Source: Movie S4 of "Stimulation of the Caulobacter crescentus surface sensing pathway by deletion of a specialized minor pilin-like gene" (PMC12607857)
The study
Caulobacter swarmer cells carry pili and a flagellum, and can make holdfast, an adhesive that attaches them permanently to surfaces. The authors delete cpaL and test what this does to pili, attachment and holdfast production.

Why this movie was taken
It is part of the single-cell measurement of holdfast timing relative to surface contact; Movie S3 is the parent strain. Cells here are ΔcpaL HF+ (NA1000 pilA-cys background, hfsA repaired so that holdfast can be made), in PYE medium in a PDMS microfluidic well, filmed at the glass-liquid interface with a 60× objective. Left: greyscale transmitted-light view (phase contrast according to the methods), used to detect cells. Right: green fluorescence of AF488-WGA, a lectin in the medium that binds holdfast polysaccharide. The clock runs from 00:00 to 41:40, apparently min:s, about 25 s per frame over 101 frames; the methods instead state every 5 s for 30 min, so the true timing is unsure. Scale bar length not stated.

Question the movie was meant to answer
Do cells arriving at the glass acquire holdfast label, and if so where and how long after arrival?

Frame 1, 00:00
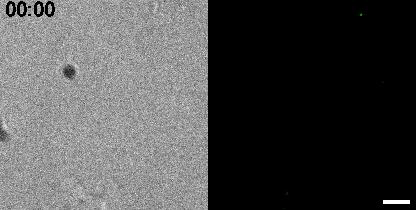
Caulobacter divides asymmetrically, and its motile daughter, the swarmer, carries a flagellum and retractile Tad-type pili at one pole. In work on related strains, surface contact that hinders pilus retraction or flagellar rotation can trigger rapid holdfast secretion at that same pole, turning a reversible touch into permanent attachment. Without contact, cells still make holdfast later, as part of swarmer-to-stalked development. CpaL is a pilin-like protein that might help pili form or sense the surface, so the experiment asks whether cells lacking it still make holdfast after landing, and how soon. AF488-WGA in the medium binds the exposed polysaccharide, so a new focus at a cell pole would report secretion, with a lag for lectin binding and detection.

At the start the glass is almost uncolonised, but one ΔcpaL cell near the upper edge is probably already anchored: the one clear WGA focus lies at the end of a faint elongated body, as expected for holdfast made at a pole before filming. A few blurred bodies near the lower edge carry a very weak focus. Two dark bodies, one only partly in the field, lie on or near the glass without label; the complete one is round and of opposite contrast to the cells, so it may be debris. The central glass is bare, leaving room to time any new arrival from its first contact.

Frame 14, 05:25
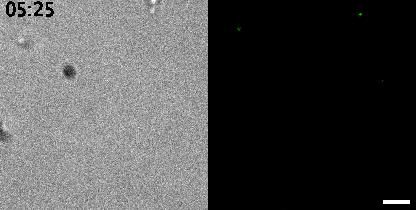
Cells, or small groups of them, are now coming and going near the glass, but no clean contact-to-holdfast sequence has appeared. A WGA focus enters at the field's left edge at 04:10, already as bright as it will be at 05:25, and by 04:35 it lies close to a blurred body near the round one. Body and focus then shift together while the label dims and recovers, so this holdfast was almost certainly made before the cells reached this glass, and its brightness follows distance from the focal plane rather than secretion.

Near the bottom edge, a WGA focus among several indistinct bodies brightens after 00:00, moves, and leaves the field around 03:00, suggesting a mobile labelled cell or small cluster rather than an anchored one. Other faint bodies crossed the lower left without staying or gaining label.

The tethered cell changes orientation beside its fixed focus, consistent with pivoting on the holdfast, and the focus is already brighter than at the start, so polysaccharide or bound lectin is still accumulating there. The two dark bodies stay put without label, so immobility alone does not imply WGA-detectable holdfast.

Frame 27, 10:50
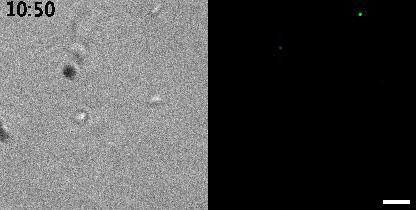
Traffic near the glass has increased, but ΔcpaL cells still show no secure sequence of arrival, stable attachment and new holdfast. One unlabelled body seen mid-field at 08:20 can be followed frame to frame until 10:50, turning and shifting mostly by less than a scale-bar length each time, and a second probably does the same lower in the field. A freely swimming swarmer would be expected to cross the field between frames, so these cells more likely drift, diffuse or move in brief contact close to the glass. They spend minutes there without acquiring label.

An intense WGA signal appears for a single frame at 08:45 near the lower left and another at 10:00 beside, but not clearly on, the mid-field body. Holdfast anchored to the glass should persist, so already labelled polysaccharide, shed or carried by a cell, more likely passed through the focal plane. The weak focus near the round body also keeps moving among blurred bodies, as expected for a small mobile cluster sharing premade holdfast.

The tethered cell strengthens its case: its body looks end-on around 08:20–09:10, then tilts again, while its WGA focus stays put and has grown to more than twice its starting signal. A faint fixed speck shows no comparable rise, so focus drift alone is unlikely to explain it.

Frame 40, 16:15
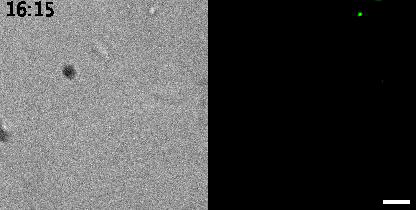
ΔcpaL cells still linger near the glass without settling. One mid-field visitor wanders away and out toward the right edge by about 13:00. The other probably turns back toward the round body, reaching it by about 14:00. A body also lies against the round one at 15:00–15:25 and stands off from it at 15:50, so the elongated, unlabelled body above it at 16:15 is probably this earlier visitor leaving rather than a fresh arrival. Minutes spent close to a surface therefore do not by themselves bring detectable holdfast, but whether losing CpaL causes this cannot be judged from this strain alone.

The weakly labelled group moves off the same way. Its focus can be followed past the round body until 11:40, its blurred bodies continue at 12:05–12:30 without visible label, and a focus is back beside them at 12:55–13:20. A small cluster carrying premade holdfast, turning in and out of focus, would explain this.

The tethered cell keeps its fixed WGA focus while its body goes from elongated to compact, as expected if the holdfast holds one pole and the body tilts. A weak signal at the field's upper edge persists from 14:10, just after several blurred bodies pass through that region, so it may be holdfast on a cell cut off by the edge. With no body resolved there, it cannot count as new secretion.

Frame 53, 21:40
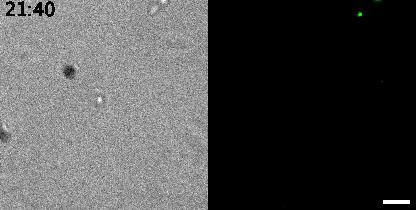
A ΔcpaL cell has now probably made the first sustained mid-field contact, with no detectable holdfast yet. A faint elongated body below and beside the round one is present from 19:35, keeps its place to 20:50, shortens at 21:15 and is compact and bright at 21:40, as expected if a cell held near one pole tips upright. In other work, pulling by Tad pili raises newly divided swarmers into this upright posture [PMC6581867]. No WGA focus accompanies it here. Pili, flagellum or unlabelled adhesive could be holding it, so this is the contact to follow for delayed secretion. The elongated visitor seen at 16:15 was gone by 17:05, so it did not settle.

Near the right edge, a weak WGA focus shifts alongside blurred bodies between 20:00 and 20:50, then is lost, probably a mobile cell carrying premade holdfast.

The tethered cell still pivots beside its fixed focus. The upper-edge WGA signal now has a possible source, a body seen there from 20:50. Because label preceded the visible body and both are cut off by the field edge, its strengthening from about 20:25 cannot time secretion.

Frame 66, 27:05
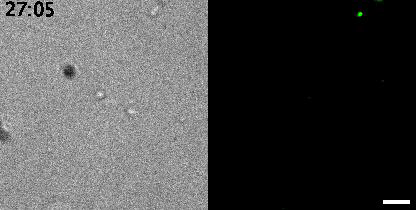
The mid-field ΔcpaL cell becomes more firmly held just as its first exposed holdfast probably appears. From 21:40 to about 25:50 its compact body wanders within roughly a fifth of a scale-bar length and moves toward the round body, as expected for a cell on a loose polar tether. From 26:15 it barely moves. A very faint WGA focus is present at its edge from 26:40 and in the same place at 27:05, where there was none before. The body has moved from one side of that point to the other, so the focus could mark the pole on which it pivots. The label appears about seven clock minutes after the cell was first visible at 19:35, a delay that includes lectin binding and detection. A stiffer, adhesive anchor replacing a flexible one would explain why wandering stops with the label, though the signal is near the detection limit and must strengthen before it counts as secretion. It cannot show whether contact or development triggered it.

A second cell, still unlabelled, arrives nearby by 25:50 and has shifted and reoriented in each frame to 27:05, so its attachment is not yet secure. The tethered cell keeps its fixed holdfast.

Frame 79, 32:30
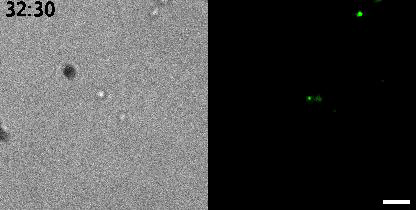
The mid-field ΔcpaL cell has very probably secreted holdfast where it meets the glass. Its faint WGA focus persists at one spot and strengthens roughly tenfold from 27:05 to 31:40 beside a compact body that hardly moves, as expected if polysaccharide accumulates at the pole holding a nearly upright cell. Growing lectin occupancy could add to the rise. CpaL is therefore probably not essential for holdfast production after landing. The roughly seven-minute delay to detectable label is compatible with slow surface stimulation or developmental secretion.

At 32:30 a diffuse WGA patch appears beside this focus without a clear body, probably passing labelled material that may inflate the latest brightness.

The second cell wanders until about 28:20, then stays put and compact from 28:45, still unlabelled. A very faint focus appears nearby at 31:40 and remains at 32:30, about six minutes after the cell was first visible at 25:50 and three after it stopped moving. Something other than detectable holdfast therefore held this cell first. The focus is offset from the body, so it may be new holdfast on a tilted cell but is unconfirmed. Another visitor lies against the round body at 28:45 and is gone in the next frame, a contact too brief to anchor.

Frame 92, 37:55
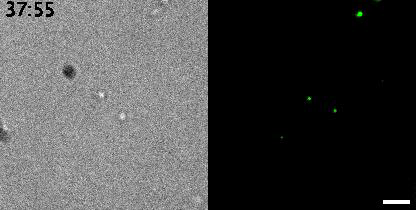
A second ΔcpaL cell has now very probably made holdfast at the glass. Its faint WGA focus strengthens at one fixed spot from 33:20 until it roughly matches the first cell's, while its compact body stays beside it, as expected for a tilted cell held by one pole. Label appeared about six clock minutes after this cell was first visible at 25:50, so two cells now show minutes-long delays. Without CpaL, both still make and expose the adhesive, though touch-triggered and developmental secretion remain inseparable.

The first cell keeps its focus. The neighbouring patch is gone by 32:55, when the focus drops back to its earlier level, so passing material probably did inflate the 32:30 brightness.

A third case follows a different course. A weak focus appears at 33:20, and a compact body is beside it one frame later, at 33:45. Unlike the first two foci, which crept up from the detection limit, this one is near its plateau at once and stays level until about 36:15. The cell therefore probably arrived carrying holdfast, although fast secretion within one frame is not excluded. The body lies elongated with one end at the focus from 35:50 to 36:40 and is lost by 37:05, while the focus remains and brightens, so the cell either tilted out of focus or detached.

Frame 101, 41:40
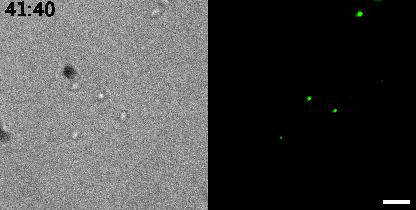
The third labelled cell now looks tethered rather than detached. An elongated body reappears beside its WGA focus at 39:35, keeps one end near it to 40:25, and is compact almost on the focus by 40:50, staying so at 41:40. It now points away from the focus on a different side than it did before it was lost, so the holdfast probably grips one pole while the body swings and tips in and out of focus, although a different cell could have landed there. The focus has strengthened since 37:55 in step with neither appearance nor loss of the body, as expected if adhesive or bound lectin keeps accumulating on the glass side. Whether this cell brought holdfast with it stays open, since its body may have been present but unseen when the label first appeared.

The two mid-field cells keep fixed foci, both somewhat brighter and equal in strength. The second tilts and rights itself around its focus, as expected for anchorage at one pole. A faint new body beside the round one, seen from 40:50, has no detectable label yet.

The movie ends with two ΔcpaL cells probably anchored by holdfast exposed minutes after they were first visible, and a third whose order is unresolved. Whether loss of CpaL alters that delay requires the parent strain and many more cells.

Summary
Caulobacter swarmers first touch glass reversibly, with pili and flagellum, and become anchored when holdfast polysaccharide is secreted at a pole. AF488-WGA reports the polysaccharide once it is exposed and bound. One ΔcpaL cell was probably already tethered in the first frame, its body pivoting beside a WGA focus that stayed put throughout. Until 19:35, visitors to the mid-field glass lingered, some for minutes, and left without gaining fixed label. A cell first visible at 19:35 then stayed, was compact and unlabelled at 21:40, stopped wandering at 26:15 and showed a faint focus from 26:40 that strengthened to 31:40. A second, first visible at 25:50, shifted until about 28:20, held still from 28:45 and gained a focus at 31:40. A third focus appeared abruptly at 33:20, one frame before its body; the body was lost from 37:05 and one was beside the focus again from 39:35. By 41:40 all three foci had adjacent bodies, as expected for cells held by one pole. The two dark bodies never labelled or moved and may be debris.

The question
Partly. At least two ΔcpaL cells very probably acquired holdfast label after reaching the glass, so CpaL is not strictly required. Label appeared at or beside the compact body, consistent with the attached pole, though the pole itself is not resolved. By the clock, label came about seven minutes (19:35 to 26:40) and six minutes (25:50 to 31:40) after each cell was first visible. These delays include lectin binding and detection, and true contact could be earlier. At 5 s per frame they would be only about 85 and 70 s. The third cell had label by the time it was seen. In the parent's Movie S3, three arrivals carried faint label in the frame they were first seen or the next one, while a fourth stayed unlabelled for the last 14 clock minutes. That contrast is compatible with slower surface-stimulated secretion without CpaL, but a few cells, some possibly bringing premade holdfast, cannot establish it. The frames at 21:40, 32:30 and 41:40 show the sequence. The trigger cannot be determined here.

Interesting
1. Both delayed cells were held at the glass before label was detectable; the second sat still for about three clock minutes first, whereas the first stopped wandering just as its label appeared. Pili, flagellum or holdfast below detection could hold them. I am fairly sure of the order, and unsure of the cause. Label pili through PilA-cys, and compare pilus-null, flagellar and holdfast-null derivatives.

2. Foci brightened gradually, including the pre-existing one, whose displayed signal rose about fourfold by 21:40 and about sevenfold by the end. A faint fixed speck hardly changed, so focus drift or display gain is unlikely. In earlier work, WGA label on attached cells rose with age for about 30 min although lectin binding itself saturated within 5 min [PMC3689610], which favours continued secretion, but lectin dose here is unknown. Pulse with two lectin colours, or add lectin to cells whose secretion has stopped.

3. Most visitors left unlabelled, while a few stayed. Some visitors moved less than a scale-bar length per frame, too little for free swimming, so they probably drifted or walked near the glass without committing. The stayers could be developmentally older swarmers, or contact could be only rarely productive. The pattern is moderately sure. Film synchronised swarmers of known age faster, alongside the parent strain, and score dwell time against label.

